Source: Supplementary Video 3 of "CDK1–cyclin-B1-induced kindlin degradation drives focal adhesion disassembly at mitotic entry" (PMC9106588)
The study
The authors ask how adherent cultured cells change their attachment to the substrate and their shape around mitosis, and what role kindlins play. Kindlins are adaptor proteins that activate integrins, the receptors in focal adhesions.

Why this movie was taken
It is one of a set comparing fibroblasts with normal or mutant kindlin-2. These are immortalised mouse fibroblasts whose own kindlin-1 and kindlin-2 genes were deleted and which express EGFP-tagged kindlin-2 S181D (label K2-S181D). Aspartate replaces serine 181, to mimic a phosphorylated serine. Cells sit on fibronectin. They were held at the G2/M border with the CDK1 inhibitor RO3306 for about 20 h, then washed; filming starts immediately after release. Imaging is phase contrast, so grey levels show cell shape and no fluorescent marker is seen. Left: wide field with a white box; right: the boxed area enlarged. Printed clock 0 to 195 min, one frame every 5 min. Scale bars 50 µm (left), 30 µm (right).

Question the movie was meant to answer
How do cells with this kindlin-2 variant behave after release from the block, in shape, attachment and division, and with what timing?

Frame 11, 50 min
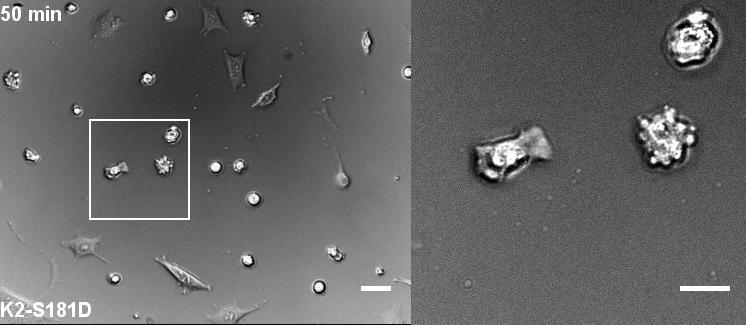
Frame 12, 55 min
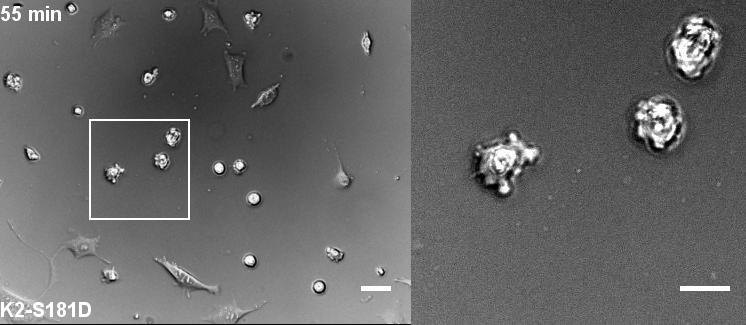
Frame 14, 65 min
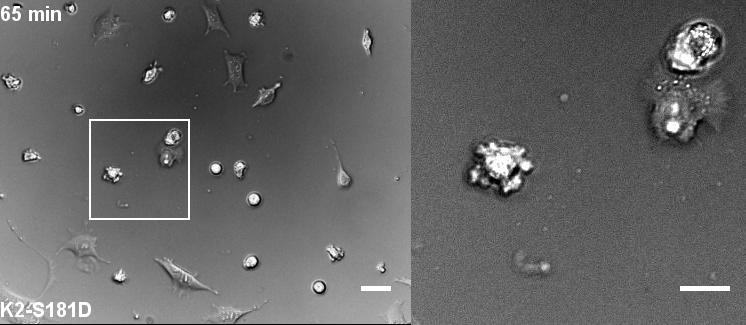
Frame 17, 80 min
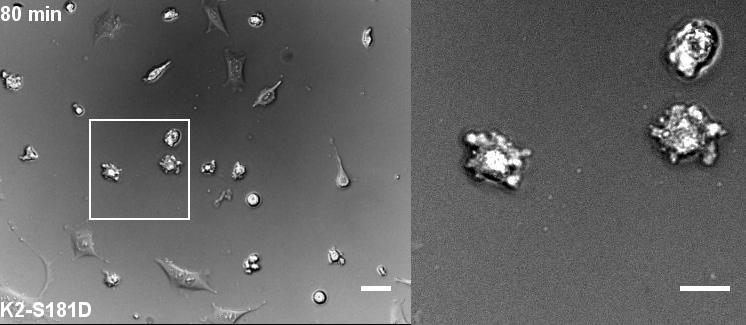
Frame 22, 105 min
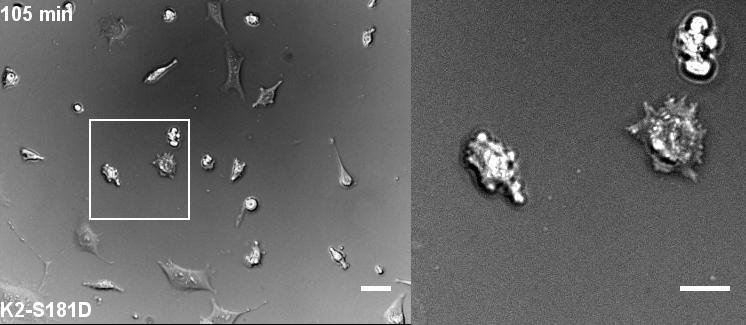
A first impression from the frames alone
Each collapse seems less complete than the one before, as if adhesion ratchets up. After the first flat phase the cell becomes a rounded, knobbed body (50-60 min). After the second it is ruffled and spiky (75-90 min). After the third it stays elongated, with thin fibres left behind (105-120 min). After the fourth, contraction stalls in a broad body with fixed short processes (135-140 min). Inference: something builds up between cycles, such as surviving contacts, deposited matrix or recovering kindlin/talin activity, or contractility falls after washout. The trend of the minima could explain the final stability, which the flat-phase timing alone does not.

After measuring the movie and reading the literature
Collapses get shallower in one fibroblast
One mutant fibroblast that repeatedly flattened and collapsed shrank back less each time after 50 minutes, but an earlier contracted phase breaks the trend and 7 of 7 other tracked cells also grew over the same period, so a gradual change with time explains it as well as a ratchet would.

First, what is missing: only 1 cell cycles fully, and phase contrast shows neither contacts, kindlin nor force. The ratchet itself was not tested.

The boxed K2-S181D fibroblast flattens and collapses four times before it stays spread from 145 min. In the window the first reader chose, the rise is real: minimum areas in 4 of 4 successive contracted intervals are 1,633, 2,172, 2,402 and 2,690 µm², in the same order at three thresholds, while peak circularity falls from 0.85 to 0.65. By eye a knobbed ball becomes a broad spiky body.

The window matters. From 0 to 40 min, before the first full flat phase, the cell was already angular and incompletely contracted (minimum 1,860, mean 2,098 µm²). The first collapse was therefore deeper than the state before it. In the coarser wide panel two of the four intervals tie. I call the observation partly confirmed, in 1 cell.

Is it driven by cycles? From 50 to 140 min, 7 of 7 other tracked cells in this field also gained area. Read in the same four windows, 4 of 7 have rising minima without full flat phases. Time alone can thus give the pattern, and for the cycling cell steps fit no better than a line in time (p = 0.17). Footprint overlap gives no sign of retained sites.

Against my reading: 3 of 7 cells lack ordered minima, and 5 of 7 shrink again after 140 min. The cycling cell grows faster than its neighbour, and its largest step spans a flat phase. The neighbour is an imperfect control, with one partial fan at 50 min. A ratchet is not excluded.

The likeliest cause is respreading with time, by recovering adhesion or falling contraction, around unstable spreads. The paper reports kindlin-2 recovery 2 h after washout in HeLa cells, and few, quickly lost focal adhesions in S181D fibroblasts; applying either to this cell is inference.

In 0 of 4 other movies did I see comparable cycling, at sparse sampling. The passages and figures I opened do not report or plot the trend. The nearest paper opened, on talin-null fibroblasts, shows spreading that collapses; growth through protrusion and retraction is ordinary. What is left as new is the order of minima in one cell. Many cycling cells, aligned separately by time and by cycle number, would decide it.

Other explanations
1. Cycle-driven ratchet (contacts, matrix or actin left by each spread): about 12%. For: step-like means; left-side processes seem to outlast the 130 to 135 min collapse. Against: pre-cycle minimum breaks the order; 4 of 7 non-cycling cells show rising minima in the same windows; footprint overlap across flat phases (IoU 0.51-0.69) is no greater than within contracted intervals (0.52-0.59), with body shifts of 6-14 µm. Untested: contact sites.
2. Falling contractility at mitotic exit: about 20%, overlapping the best explanation. For: blebs and knobs wane in the cycling cell. Against: no force or myosin readout; neither division nor mitotic exit of this cell is seen; 5 of 7 other cells contract again after 140 min.
3. Post hoc ordering of irregular fluctuation in one cell: about 15%. For: n = 1, selected window, wide-panel tie. Against: order holds at three thresholds.
4. Segmentation, focus or halo artefact: about 3%. For: areas include halo. Against: visible by eye and at three thresholds; halo enlarges the roundest frames and would hide the low minima.

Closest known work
Nearest: PMC4749545 (opened). Talin-null fibroblasts on FN with Mn2+ form a circumferential lamellipodium that detaches and collapses, then fail to rebuild it; kindlin-null cells rarely form one. Same: unstable spreading with faulty integrin activation. Differs: no recovery, no post-release series. Left as new: only the ordered contraction minima in one S181D cell.
PMC2958305 (opened): talin1-depleted endothelial cells spread, then cannot maintain it; worsens with time.
PMC10104879 (opened): mitotic HeLa cells bind ECM transiently and cannot reinforce adhesion; no cycles.
PMC4167701 (opened): lamellipodial protrusion/retraction cycles mature filopodial adhesions; nearest to a ratchet, but about 1 µm and under a minute.
PMC10724447 (opened): imposed 30-min attach/detach cycles speed F-actin kinetics, memory for hours; externally driven, hMSCs.
PMC3507925 (opened): spread area grows through protrusion and retraction in ordinary spreading of A549-Epac1 cells.
PMC7614879, PMC10165398 (not opened; search only): mitotic respreading; rounding on adhesion loss.

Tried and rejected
First wide-panel tracking failed because the white box was filled as one object; repeated with lines masked, where the cycling cell's thin flat phases are still missed, so faint flat phases in other cells cannot be excluded. Enlarged-panel masks merge with the top cell at 65-70 and 95-100 min and with the neighbour from 170 min; these frames and 115 min (debris) were left out of the contracted-area test. Footprint overlap as a test of retained sites did not discriminate. Flat-phase peak areas were not used because faint edges are under-segmented. My first draft called the neighbour free of flat phases and its growth general; the partial fan at 50 min and the later shrinkage of 5 of 7 cells made me narrow this.

